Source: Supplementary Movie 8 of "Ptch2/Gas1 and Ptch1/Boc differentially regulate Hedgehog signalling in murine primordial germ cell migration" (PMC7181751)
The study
Primordial germ cells (PGCs), the precursors of eggs and sperm, migrate through the mouse embryo to the genital ridges. The authors test what Hedgehog signalling and its receptors do in this migration, using embryo slices, dissociated cells and mutant mice.

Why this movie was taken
It is one of six movies of random (non-directional) PGC motility outside the embryo, each with a different treatment. Genital ridges from E10.5 Stella-GFP mouse embryos were dispersed into single cells and plated on a layer of mitomycin-treated NIH3T3 feeder cells. This culture received 40 µM cyclopamine, a Hedgehog pathway antagonist; the companion movies show solvent (DMF), purmorphamine, Shh-N, vismodegib and tomatidine. Green is GFP from the Stella transgene, marking PGCs; the grey image appears to be transmitted light showing the other cells. Single panel, laser scanning confocal. The methods state one image every 15 min for 16 h; no clock or scale bar is visible in the first and last frames.

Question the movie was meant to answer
How do isolated PGCs move, in speed and distance travelled, when cyclopamine is present?

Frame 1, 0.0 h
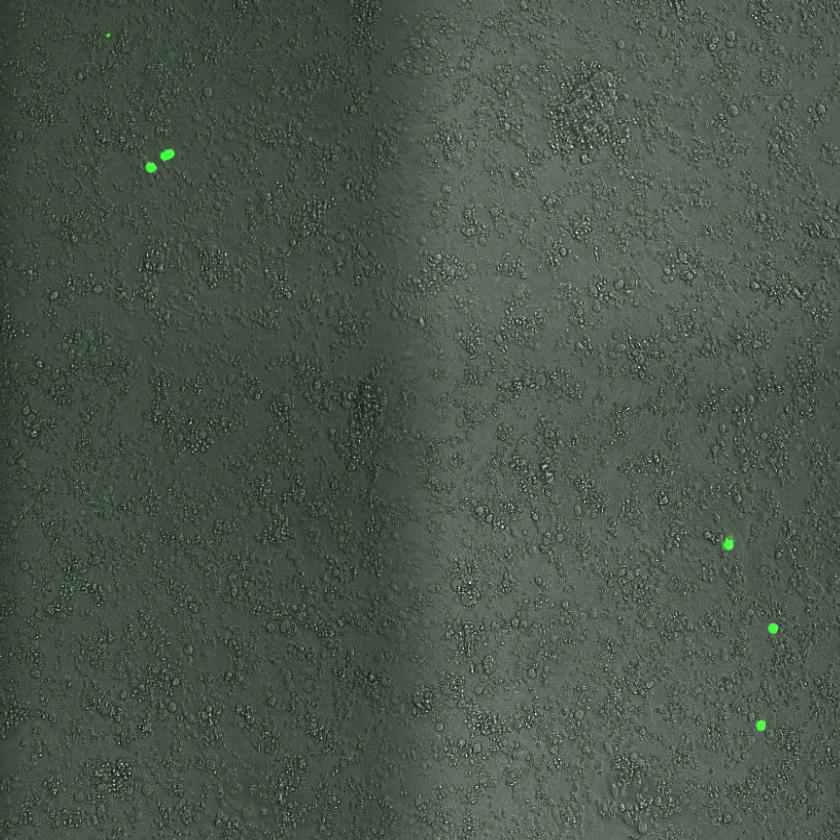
Primordial germ cells taken from the genital ridge are sitting here as isolated cells on a feeder layer, cut off from the tissue that normally guides them. In the embryo around E10.5, PGCs finish crawling from the hindgut through the mesentery into the ridges, using actomyosin-driven shape changes and cues such as KIT ligand and CXCL12 from surrounding somatic cells. Dispersal removes that spatial layout, so movement here should reflect mainly the cells' intrinsic motility plus whatever support the non-dividing NIH3T3 cells give. Cyclopamine binds and inhibits Smoothened, the membrane protein that relays Hedgehog signals once Patched releases it; the test is whether PGCs still travel with that relay blocked. The feeders can also respond to Hedgehog, so an indirect effect is possible.

Stella-GFP marks only a handful of cells: three well-separated PGCs, and elsewhere one PGC beside an elongated body that could be two touching cells or one stretched or dividing cell. Most are compact and nearly round, with no clear protrusions; only one of the three has a slightly uneven outline. Roundness probably reflects recent dissociation and incomplete attachment, though drug-suppressed polarisation would look the same. The unlabelled cells and clumps around them are probably feeders and ridge somatic cells. One frame cannot reveal motility.

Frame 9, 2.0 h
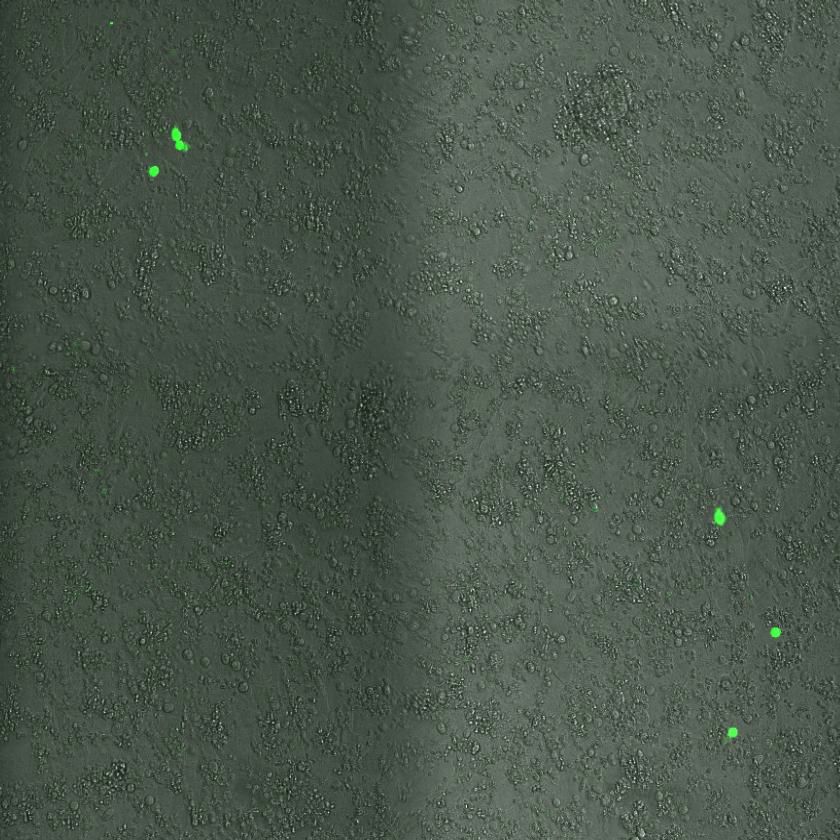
PGCs are crawling with cyclopamine present, though not all of them. Of the three separated PGCs, the upper one advances fairly persistently, about two and a half cell diameters in two hours, becoming elongated along its path. The lowest covers a similar net distance at right angles to that, mostly in one burst: it stretches along its direction of travel by 0.8 h, then becomes compact and creeps on. The PGC between them stays round and almost in place, so culture drift cannot explain the movement.

Stretching followed by shortening probably reflects front extension, adhesion to feeders and actomyosin-driven retraction of the rear. Different headings fit non-directional motility. Complete suppression of polarisation is therefore unlikely, but slowing cannot be judged without the solvent control.

The elongated body reorients, shifts away from its neighbouring PGC and now shows two lobes with a narrow junction, favouring two touching PGCs, though incomplete division remains possible. From 1.2 h the lower lobe holds a faint broad protrusion on the side away from its partner, so the lobes already polarise separately. Their neighbour barely moves.

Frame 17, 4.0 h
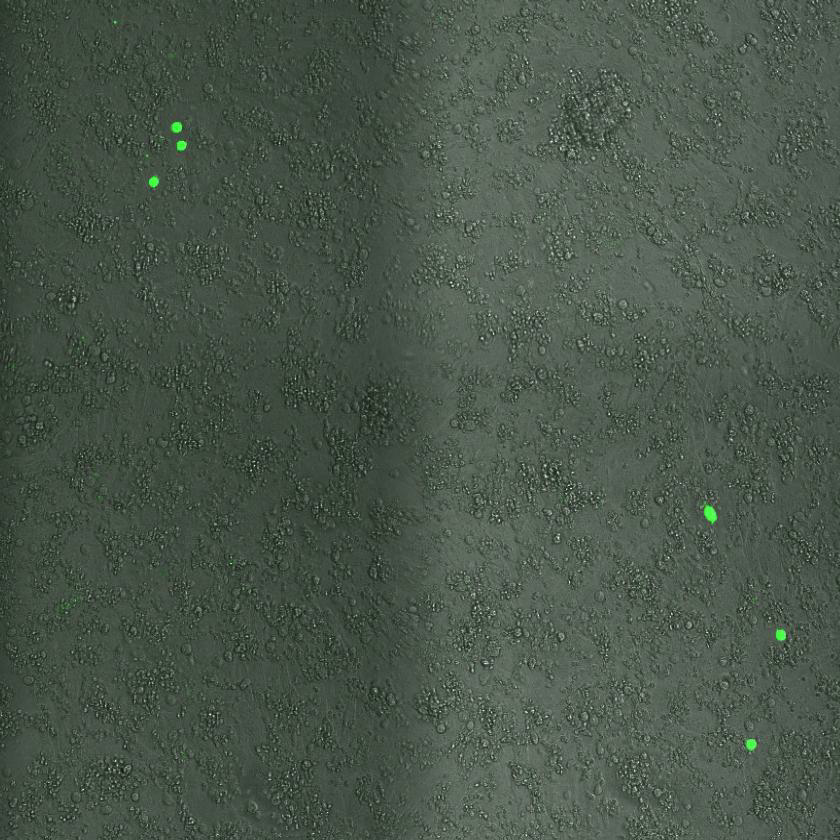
PGCs remain motile under cyclopamine, but movement is now slower and patchy. The lowest PGC of the separated three travels furthest, about two cell diameters: it moves in one direction until 2.8 h, nearly pauses, then turns and steps on between 3.2 and 3.8 h. The upper PGC, previously steady, advances less than one diameter and turns sideways. From 2.2 h its outline covers about one and a half times its starting area, so it has probably flattened or grown. Its slender projection at 2.2 h gives way to a broader outline and then a tilted long axis, so it is probably repolarising rather than shutting down. The middle PGC extends small protrusions at 2.2 and 3.0 h but gains only about half a diameter, suggesting that protrusion without firm traction achieves little.

The two-lobed body resolves into two round PGCs at about 3.2 h. Until 3.0 h the lobes point away from each other, each tapering or protruding at its outer end; then a gap opens, the outer processes shrink and the upper cell moves off. Opposed crawling probably helps pull them apart, although late cytokinesis or loosened adhesion could also explain it. Their formerly slow neighbour creeps away by about one diameter. Pauses and turns fit random motility; without the solvent control, slowing cannot be assigned to cyclopamine.

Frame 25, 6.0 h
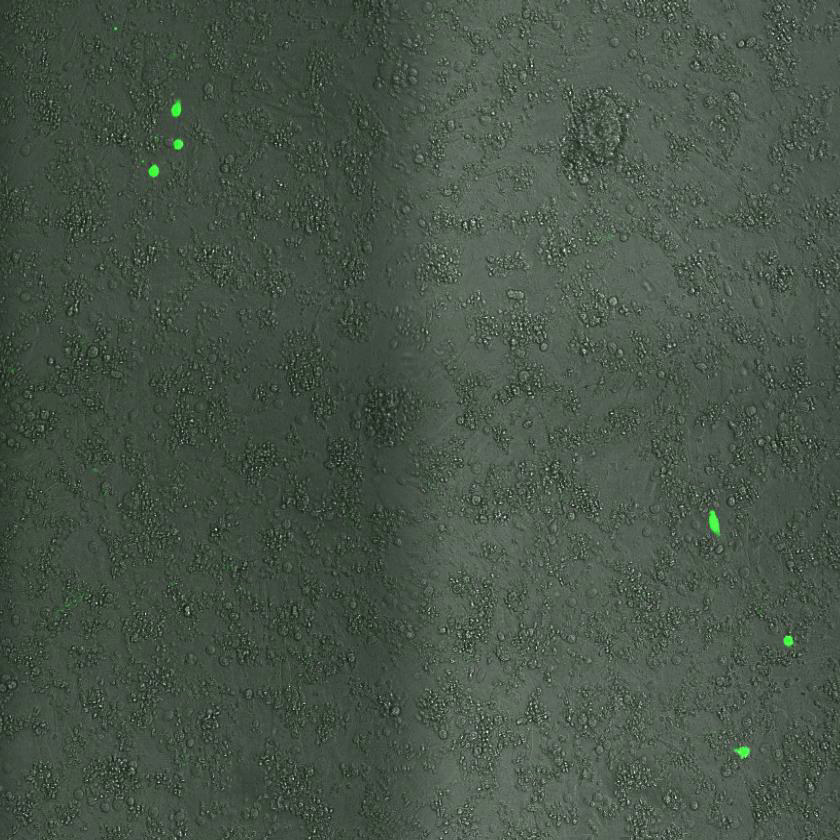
PGCs keep repolarising under cyclopamine: cells that had stalled start moving and others slow down, so pausing is not an irreversible loss of motility. In the former touching pair, the upper PGC now travels furthest. It moves nearly two diameters away and becomes pointed along its path, while its partner barely shifts. They now behave as independent cells. Their neighbour, which had crept away, turns back and gains about one diameter, mostly after 5.2 h.

The lowest of the three separated PGCs best shows trial and error. It extends a faint process at 4.8 h, loses it, and by 5.8 h protrudes and advances on the opposite side, probably because the first protrusion did not gain traction. The middle PGC makes its one-diameter step mainly before 5.0 h. The upper one steps early, then stretches into a spindle with little net advance, perhaps because its rear stays anchored.

Differing headings argue against drift. Smoothened inhibition has not abolished protrusion or crawling, but a partial effect still needs the solvent control.

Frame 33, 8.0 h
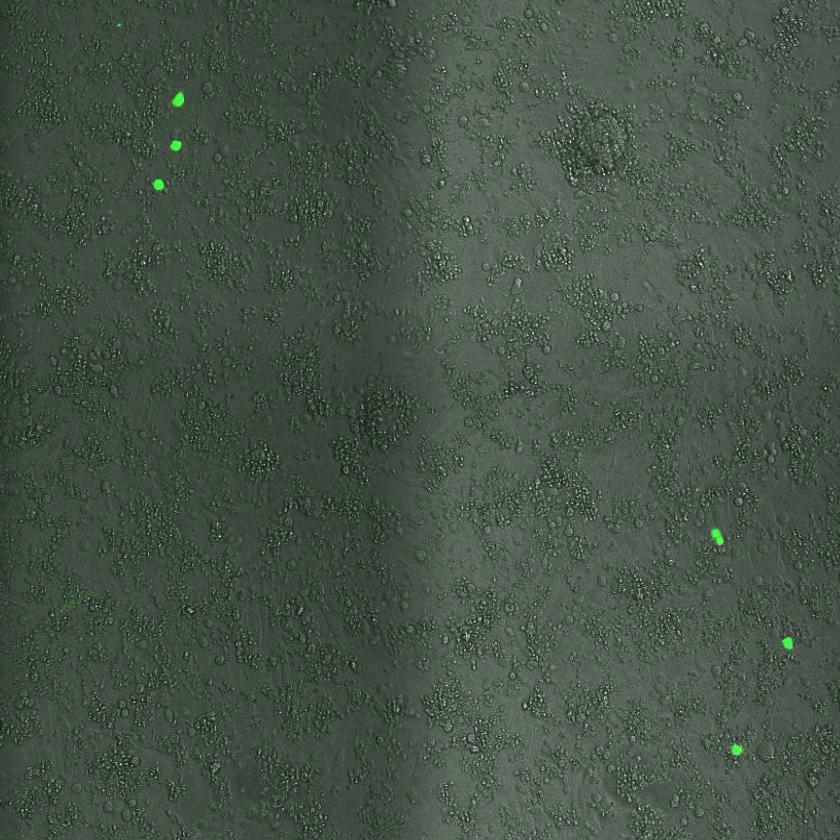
The upper of the three separated PGCs probably enters mitosis and begins dividing, so cyclopamine has not obviously stopped the cell cycle in this cell. It is still a spindle creeping along its long axis until 7.0 h, then rounds up abruptly by 7.2 h and holds its position. By 8.0 h it is two lobes with a narrow waist. That sequence within an hour fits loss of adhesion and cortical stiffening, followed by ring-driven cleavage. No second PGC approaches, which argues against an encounter, although chromosomes are not labelled and separation is not yet visible. It also makes late cytokinesis more plausible for the earlier touching pair.

Other PGCs remain uneven. In the other group, the lowest moves just over one diameter away from its neighbours, mainly between 7.2 and 7.8 h, and the upper advances by somewhat less, while the cell between them stays put. The lowest of the separated three loses its protrusion and rounds up with little net gain. Division can therefore lower a track's speed independently of any block on motility.

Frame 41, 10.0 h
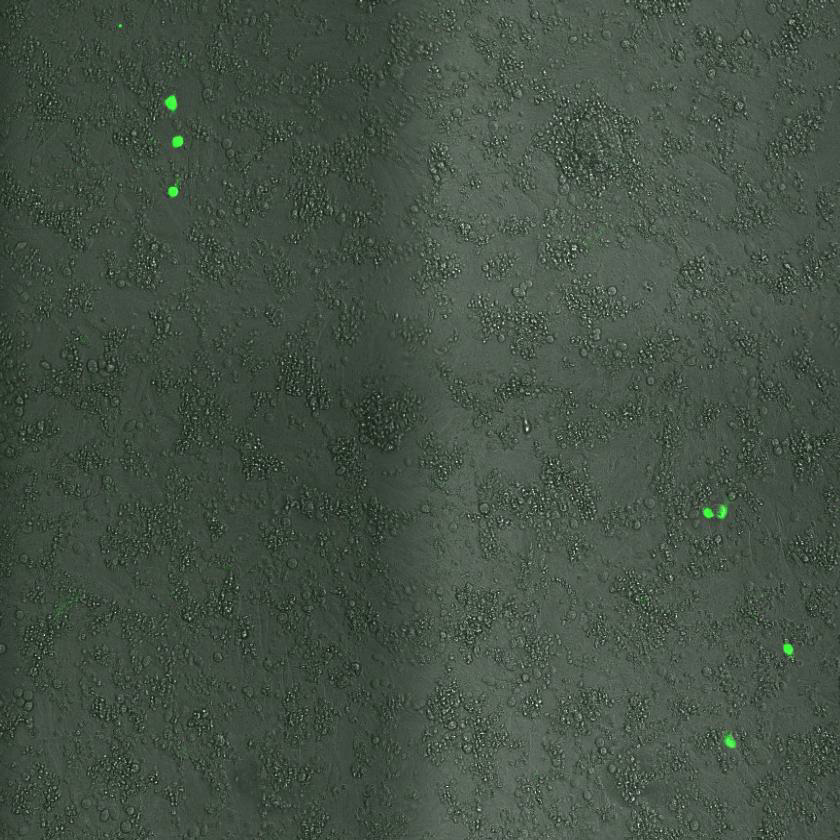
The dividing PGC has most likely produced two daughters, raising the count of Stella-GFP bodies from six to seven with no other PGC nearby to account for the extra one. Separation was not smooth: the two lobes draw together into one compact body by 8.8 h, reappear along a new axis at 9.0 h, stretch into a bent pair and show a gap by 10.0 h. While compact, the body covers only about three quarters of the area of the rounded mother before cleavage, as if one daughter lay over the other. That favours overlapping daughters, perhaps held by an intercellular bridge, over furrow regression, which should restore the mother's full outline; a thin bridge may persist. The pair shifts about two cell diameters meanwhile, so the daughters probably regain adhesion and crawl soon after cleavage, with cyclopamine still present.

In the other group, the lowest PGC extends a process along its new heading at 8.2 h, advances about one and a half diameters by 9.0 h, then stalls. Its upper neighbour moves back and forth and ends less than one diameter from its start. The lowest of the original separated three steps nearly one diameter, mainly after 9.2 h. Bursts and reversals persist.

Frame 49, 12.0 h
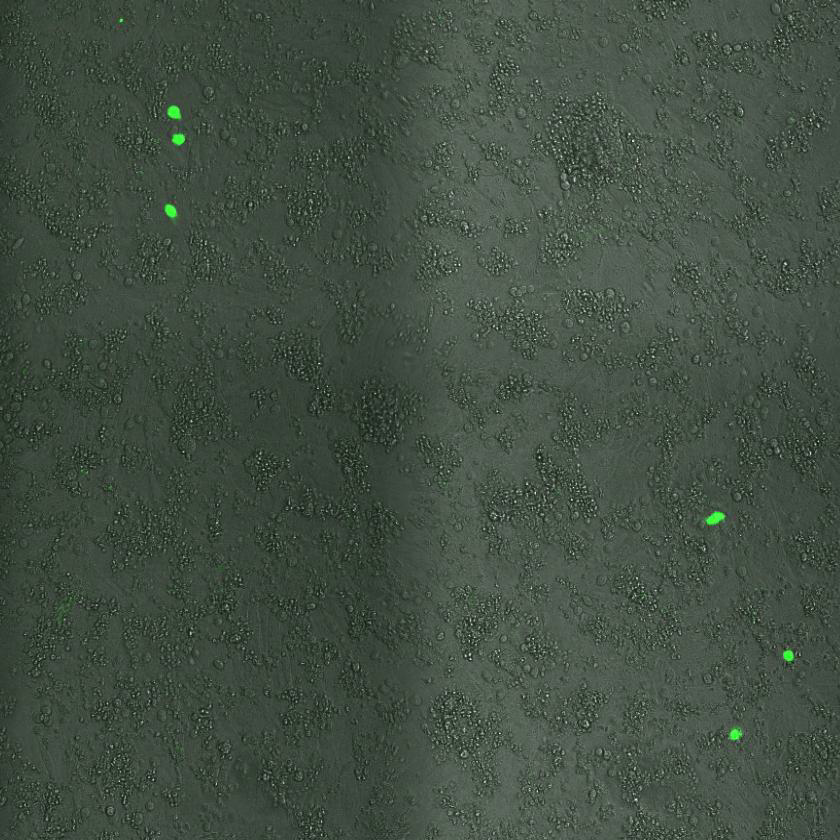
The two daughters of the earlier division come back together, so cleavage has not yet sent them apart for good. Their centres draw up to about one and a half cell diameters apart at 10.5 h and a gap stays visible until 11.2 h. Then the daughter farther from the other Stella-GFP cells closes in; they touch by 11.5 h and form one elongated body by 12.0 h. The gap of more than an hour favours two complete cells re-adhering or overlapping over cell fusion. A residual bridge could also have kept them close: mouse PGCs from E10.5 divide with incomplete cytokinesis and form cysts of bridge-linked sisters [PMC8249907]. No GFP strand is seen across the gap here, but a thin bridge would probably escape detection, so the cause is a guess.

Other PGCs keep searching under cyclopamine. In the other group, the lowest PGC steps away early, then stalls as a round cell with small processes on changing sides. It stretches by 11.8 h and moves off, gaining more than one diameter in all. The upper PGC swings its protrusion from sideways to facing its neighbour and then advances almost one diameter, so protrusion precedes movement. The lowest of the original three travels about one diameter, then reverses, so net displacement understates its motility.

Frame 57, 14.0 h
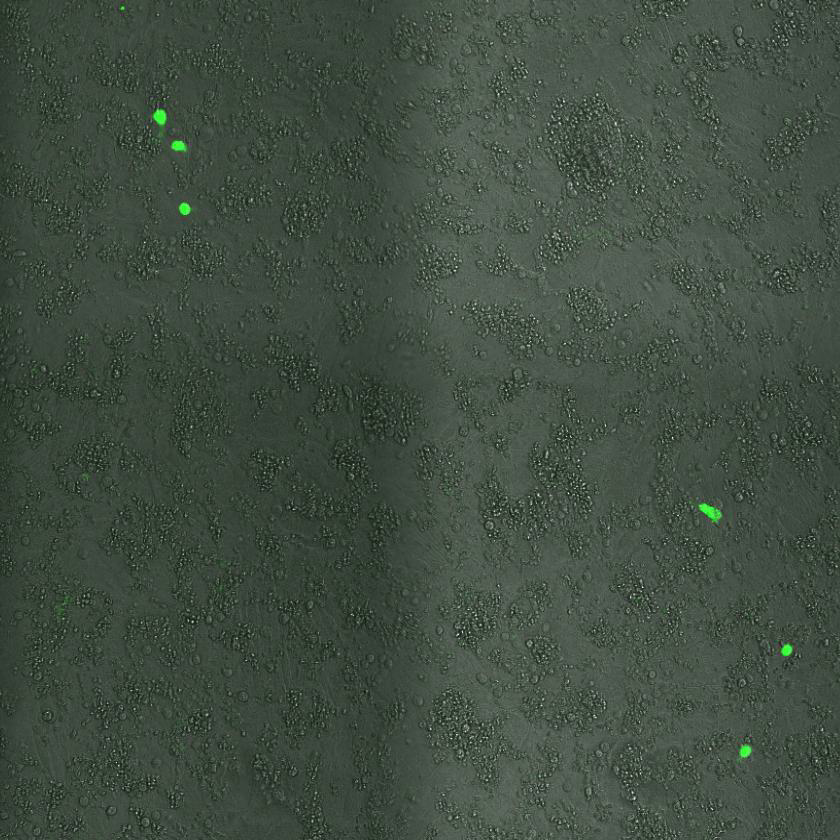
The probable daughter pair stays joined for the whole interval and goes almost nowhere, although its cells remain active. Two lobes with a narrow waist are plain at 12.8 and 13.0 h while the long axis swings only modestly; then the pair compacts at 13.2 h and re-extends along a nearly perpendicular axis by 13.5 h. Net shift is about two thirds of a diameter, perhaps because adhesion or a persisting bridge makes the two cells pull against each other. The lobes weaken the case for fusion.

The lowest of the original three stretches sideways at 12.2 h and travels about one and a half diameters by 12.8 h. From 13.0 h it reverses for more than two diameters, ending nearly two diameters from where it began the interval. The middle PGC edges one way and back while staying round.

In the other group, the upper PGC extends away from its neighbour by 12.8 h and follows by about one diameter, so last interval's approach was not lasting attraction. The lowest, drawn into a spindle with a thin tail at 13.5 h, also gains about one diameter. Another Stella-GFP body appears briefly at the field's edge. Protrusion, traction and reversal all persist under cyclopamine.

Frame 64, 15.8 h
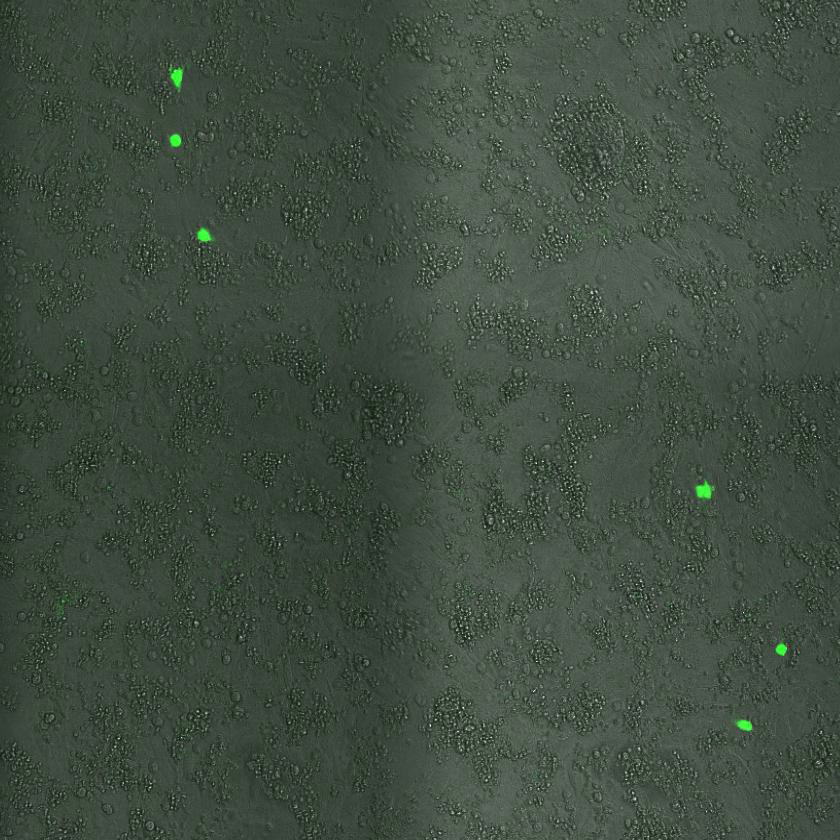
PGCs are still polarising and travelling after almost 16 h in cyclopamine, so prolonged exposure has not exhausted their motility or caused obvious loss of these cells. In the non-dividing group, the lowest PGC stretches into a spindle by 14.5 h, moves along that axis until 15.2 h, then protrudes sideways and turns, covering nearly three diameters. The upper one elongates by 14.5 h and advances nearly four diameters, mostly before 15.5 h, widening the gap from its nearly stationary neighbour. Their opposite headings rule out drift and fit alternating front extension and rear retraction.

The lowest of the original three shifts sideways, reverses, then climbs and swings back, so its two-diameter net gain understates its path. The middle PGC again hardly moves.

The joined daughters now advance nearly two diameters, slowly at first and then as far again in the last half hour, when they contract into a compact, many-cornered body; attachment therefore does not prevent travel. Whether cyclopamine slows PGCs depends on comparing such tracks with solvent controls.

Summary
Isolated PGCs on feeders move by repeatedly polarising, extending a front, gaining traction and pulling up the rear, probably through actomyosin. Without the embryo's tissue layout, their headings differ and change. Cyclopamine blocks Smoothened in PGCs and feeders alike, yet crawling continues throughout. At 0 h most of the six Stella-GFP cells are compact. By 2 h two have travelled about two and a half diameters each, and at about 3.2 h a touching pair separates. Until 8 h, pauses, turns and reversals alternate with bursts. One PGC rounds up at 7.2 h, is two-lobed at 8.0 h and shows a gap by 10.0 h, most likely a division. The two daughters touch again by 11.5 h, stay joined, and advance together during the last two hours, fastest after 15.2 h. Over the movie, the most mobile cells end about seven or eight diameters from their starts, moving in opposite directions, whereas three end within about two diameters. No obvious PGC loss occurs.

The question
Partly answered. With cyclopamine present, PGCs move intermittently and without a shared direction. Comparing 0 and 15.8 h, net displacement ranges from about one and a half to nearly eight cell diameters, so the fastest average roughly half a diameter per hour, with bursts above one per hour. The lowest of the separated three covers about 26 diameters of path yet ends about one and a half from its start, so path length and net distance differ greatly. Absolute speeds cannot be given without a scale bar. Tracked the same way and assuming the same magnification, the median path speed is about 1.0 diameter per hour here (seven tracks), about 1.1 in the solvent movie (five tracks) and about 1.5 with Shh-N (seven tracks), with wide overlap. These single fields therefore show that cyclopamine does not abolish motility, but they cannot establish a modest slowing; that needs many more cells and repeats.

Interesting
First, the probable daughters separate, then rejoin and travel together (8.0–15.8 h). They may keep a bridge or re-adhere, an early step toward germ-cell cysts. I am fairly confident of division, because the rounded mother covers about one and a half times the area of a typical PGC here, as expected for twice the volume, but unsure of the link. Imaging membrane, chromosome and bridge markers, plus E-cadherin blockade, would separate these options. TEX14 alone would not suffice, since about half of early bridges (E10.5–E12.5) lack it [PMC8249907].

Second, two PGCs stay mostly round and nearly stationary while others roam. They could be less adherent, damaged or already losing migratory behaviour; in embryos, PGCs stop migrating and aggregate in the ridges from about E11, and added Steel factor (KIT ligand) restores their motility [PMC3188585]. The difference is clear, its cause unknown. Viability dyes, KIT or pluripotency-marker staining after tracking, and more cells would test it.

Third, unlabelled cells begin fairly dispersed and gather steadily into denser clumps with clearer spaces between them. The solvent culture does the same, so cyclopamine need not cause it. Ridge somatic cells may be re-aggregating, changing PGC traction and local signals; that effect is a guess. Labelled somatic cells or sorted PGCs on feeders alone would test it.

